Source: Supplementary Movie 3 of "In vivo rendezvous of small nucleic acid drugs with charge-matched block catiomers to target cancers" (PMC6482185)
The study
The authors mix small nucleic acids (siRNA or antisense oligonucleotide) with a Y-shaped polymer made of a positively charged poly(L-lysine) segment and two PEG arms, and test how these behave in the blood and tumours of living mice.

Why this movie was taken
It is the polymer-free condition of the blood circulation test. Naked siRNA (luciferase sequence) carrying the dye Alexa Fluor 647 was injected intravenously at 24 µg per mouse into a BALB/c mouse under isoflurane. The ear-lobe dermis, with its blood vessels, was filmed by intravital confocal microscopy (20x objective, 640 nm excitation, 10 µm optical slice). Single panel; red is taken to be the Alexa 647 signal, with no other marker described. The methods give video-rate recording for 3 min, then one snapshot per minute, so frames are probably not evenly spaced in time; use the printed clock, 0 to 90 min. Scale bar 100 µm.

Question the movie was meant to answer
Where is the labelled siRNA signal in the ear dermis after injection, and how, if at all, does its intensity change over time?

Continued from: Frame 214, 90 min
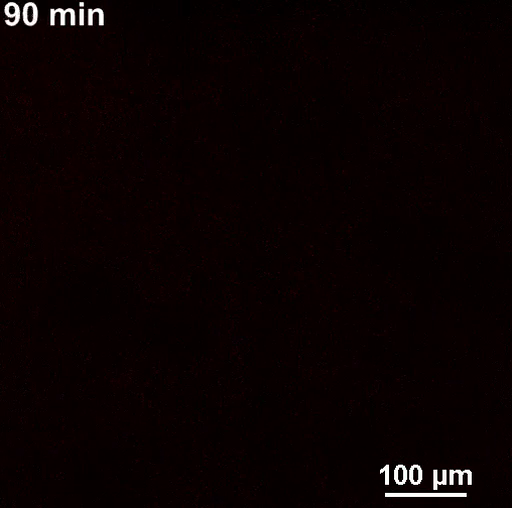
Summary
The heart carries intravenous siRNA to the ear, plasma distributes it through arteries, capillaries and veins, and other organs and tissues remove it. For about 17 s no label had arrived and the ear was evenly dark. Then, still at 0 min, Alexa 647 signal filled a probable artery about 45 µm wide, neared the detector ceiling within about 10 s, and dropped steeply as the bolus passed and mixed. A companion vein about 105 to 110 µm wide began to fill some 15 s after the artery, from its margins inward. From about 1 min both vessels dimmed in proportion, with a half-life near 1.5 min and no second surge. That fits systemic clearance, but faster than kidney filtration alone should give (mice filter about 1 mL per minute per 100 g, PMC3747225), so escape into tissues probably contributes.

Label was detectable in the dermis within the first minute or so and rose steadily while plasma fell. By 8 to 10 min the vessels no longer stood out, and soon their lumens were darker than their margins. The dermal signal peaked at about 18 to 22 min, then fell by 2 to 3 percent per minute to 90 min. The level stretch from 67 to 72 min began with one abruptly low reading and is not a true plateau.

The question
The labelled siRNA signal is inside vessels at first. It peaks in the artery and then, before the clock has passed far beyond 1 min, in the vein; it falls markedly by 4 min and no longer marks the lumens by 8 to 10 min. A diffuse dermal signal replaces it, peaks at about 20 min and declines to nearly a fifth of its highest excess by 90 min. The movie answers clearly where the bulk of the signal is and that it leaves plasma within minutes. It also supports leakage well: dermis brightened while vessels dimmed, and the seconds before arrival show that autofluorescence was negligible. Bleaching and small focus changes remain uncontrolled in the late decline, near-saturation hides the true peak, the later vessel readings include dermal haze, and the dye does not prove intact siRNA. In the polymer condition of the same test (Supplementary Movie 4), the vein kept roughly 40 percent of its early signal at 120 min, so optics and recording alone do not explain the rapid loss here.

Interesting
The vein filled along both margins before its core, with a stronger stream on the artery side, perhaps because nearby tributaries return labelled blood along the walls while longer paths feed the centre. A side branch that lit up at the vein's far margin would suit this. I am confident of the pattern and moderately of the cause. Fast imaging of an inert plasma tracer, with tributaries mapped, would test it.

The vein's outer signal edge lay roughly 15 to 20 µm farther out at 4 min than at its peak, and bright lines later remained between artery and vein and along the vein's far wall as the lumens emptied. Label may collect in the outer wall or perivascular matrix; dilation or blur could mimic the edge shift but not easily the lines, so confidence is moderate. A large dextran marking the lumen, with depth stacks, would separate these.

Rounded patches stayed darker than the dermis, visible from about 2 min, though nothing marked them before label arrived. Two of them coincide with the dark gap in the artery and the notch in the vein, so they probably also shade what lies beneath. They may be hair follicles with sebaceous glands; I am moderately sure of their identity, less so of how far they exclude label rather than block light. Lipid staining and ear sections would test this.

